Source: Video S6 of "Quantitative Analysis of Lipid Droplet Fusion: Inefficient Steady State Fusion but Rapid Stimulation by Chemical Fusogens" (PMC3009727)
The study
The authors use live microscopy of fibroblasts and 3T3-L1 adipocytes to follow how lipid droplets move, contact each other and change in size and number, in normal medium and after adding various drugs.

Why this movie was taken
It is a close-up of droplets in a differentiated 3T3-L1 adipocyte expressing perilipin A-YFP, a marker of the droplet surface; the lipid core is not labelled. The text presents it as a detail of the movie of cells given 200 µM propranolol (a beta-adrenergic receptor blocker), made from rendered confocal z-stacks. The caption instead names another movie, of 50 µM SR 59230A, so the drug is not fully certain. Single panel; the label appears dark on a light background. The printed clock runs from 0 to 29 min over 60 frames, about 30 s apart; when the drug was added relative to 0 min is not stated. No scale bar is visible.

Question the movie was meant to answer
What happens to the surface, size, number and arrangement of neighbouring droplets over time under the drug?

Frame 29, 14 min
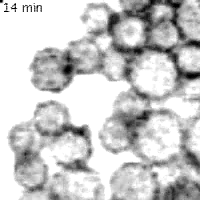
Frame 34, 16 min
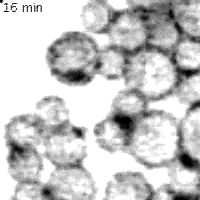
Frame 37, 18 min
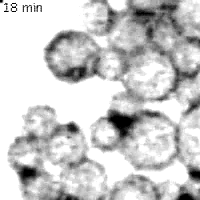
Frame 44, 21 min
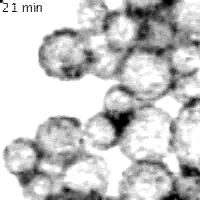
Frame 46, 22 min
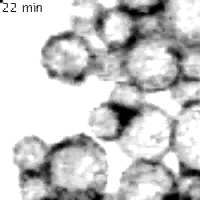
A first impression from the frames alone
Fusions cluster in time and space, as if one coalescence primes the next nearby. Seen: the chain pair fuses between frames 26 and 27, and the product takes in the next droplet between frames 29 and 31. The left cluster fuses at frame 44 and again at frame 46. The small droplet between the two large ones disappears at frame 49, and the lower large droplet on the same patch fuses one step later. Three droplets below the cluster apparently join in one step just before frame 55. Established: coalescence releases surface energy, and rounding moves attached neighbours. Inference: the pull or push could thin neighbouring contacts, or a fresh product could have an unsettled monolayer that fuses again easily. Because the fusion rate also rises overall and large products have more neighbours, chance clustering is not excluded.

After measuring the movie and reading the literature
Fat-droplet mergers look clustered, but chance suffices
In one fat cell given a droplet-fusing drug the listed mergers mostly happen as described, but only 8 of 47 neighbouring pairs of mergers fell within a minute of each other, not significantly more than shuffling gives, so a strong chain reaction is unlikely in that cell and a weak one is unproven.

The test that would decide this, the fusion risk of contacts beside a fresh product against matched contacts in many cells, cannot be run on these rendered movies. The substitute I could run did not reach significance in the cell concerned.

Fat droplets in this adipocyte were made to merge by a high dose of propranolol. The first reader saw mergers in bursts at neighbouring spots and asked whether one primes the next.

Six of the seven listed events are there: the chain pair joins at frame 27 and takes in a third droplet at 30; the left cluster merges at 44 and 46; a small droplet on the dark patch is lost at 49, and the large one beside it merges at 50. The partner at 49 is unidentified, and the event at 55 lies too near the edge to count droplets. Three more, at 29, 54 and 57, were not listed.

The movie is an exact enlargement of Video S5, which settles the drug. I logged abrupt changes over that whole cell with a detector that recovered 10 of 10 known events, checked candidates by eye, and shuffled event times, which preserves the overall rise in rate and local density. Of 47 near pairs among 39 clear events, 8 fell within a minute, against 10% expected (p = 0.065), and 11 within two minutes (p = 0.24); looser lists were weaker. Planted contagion shows that 30% or more triggered fusions is disfavoured, 10% would match the data, and a 10% effect would usually be missed.

Other treated cells are mixed. In S4 one cluster collapses in three consecutive frames, but its sister cluster fuses at spaced times and shuffling gives no excess (p 0.45-0.59). S3 automatic detections show a modest excess (p about 0.01), which speaks against pure chance; it is absent at the closest distance within a minute and includes focus changes and shoved droplets, which would fake clustering.

The simplest account is independent fusion among touching droplets during a limited drug-driven period, with each product inheriting its parents' contacts. That is inference: contacts were not mapped and no mechanism was measured.

The paper already shows the opening sequence: the Fig 3b insert is this chain at 13, 13.5 and 15 min, described as sequential fusion, and the text says many droplets fuse repeatedly within a limited period. Its other figures opened, including S1 and S2, contain no test of priming. Searches returned no measurement of contagious droplet fusion in cells. Blinded, contact-matched event logs from many cells would settle the small remaining excess.

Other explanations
(1) Weak priming by a recent fusion, mechanical or monolayer-based (about 15%). For: S5 excess, matched by about 10% contagion in simulation; S3 29/122 against 0.16 expected within 60 s at 26 px, p 0.010; one S4 cluster fusing in consecutive frames 42, 43, 44 after a pause. Against: S5 not significant in any of 3 lists; S4 label shuffle p 0.45-0.59 (only 12 events); S3 absent at the closest radius within 1 min, where contact priming should be strongest; no correction for many windows. Caveat: the detector suppresses same-site detections in adjacent frames, which hides the shortest lags.
(2) Shared local state - a region reached by drug, or thinned, or richer in contacts together (plausible). For: S3 excess broadens with radius and lag. Against: region stratification hardly changes S5.
(3) Detection artefact: one fusion shoves neighbours, and rendering or focus changes are counted as fusions. For: S3 clips include focus flips and movement. Against: cannot explain the hand-read S6 events.
(4) Splicing or clock error: not supported; S6 follows S5 frame for frame.
(5) Strong avalanche (≥30-40% of fusions triggered nearby within 1-2 min): unlikely in this cell.

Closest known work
PMC3009727 (source, opened) is the nearest: same cell, same opening sequence, reported as sequential/multiple fusion. What it lacks: any test or claim that one fusion promotes another; all that is left as new here is a non-significant clustering test. PMC12692553 (opened, keyword passages): protein-free droplet mimetics, monolayer fusion is the rate-limiting barrier, set by lipid composition and only weakly by size (50-200 nm); bulk kinetics, no neighbour effects in the passages read. PMC13167835 (opened by keyword; no match for avalanche/cascade/neighbour). PMC3237475, PMC4755750, PMC6005886 (abstract openings only): protein-driven droplet clustering/fusion and transient emulsion coalescence, not contagion. Seven searches returned no measurement of contagious droplet fusion in cells; emulsion coalescence avalanches are a remembered lead, not verified.

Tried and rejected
First change detector (local correlation) saturated on blank background, discarded. Circle fits too rough for a volume ledger. Pooled S3 test could be inflated by two cells with different timing, so it was stratified by cell and visible focus flips dropped; the nominal excess remained. S4's 42-43-44 run was tested against its sister cluster and not supported. Event acceptance was by one non-blinded reader; many windows were tested without correction. Contact-matched hazard, sub-second imaging and triggered fusion could not be done.

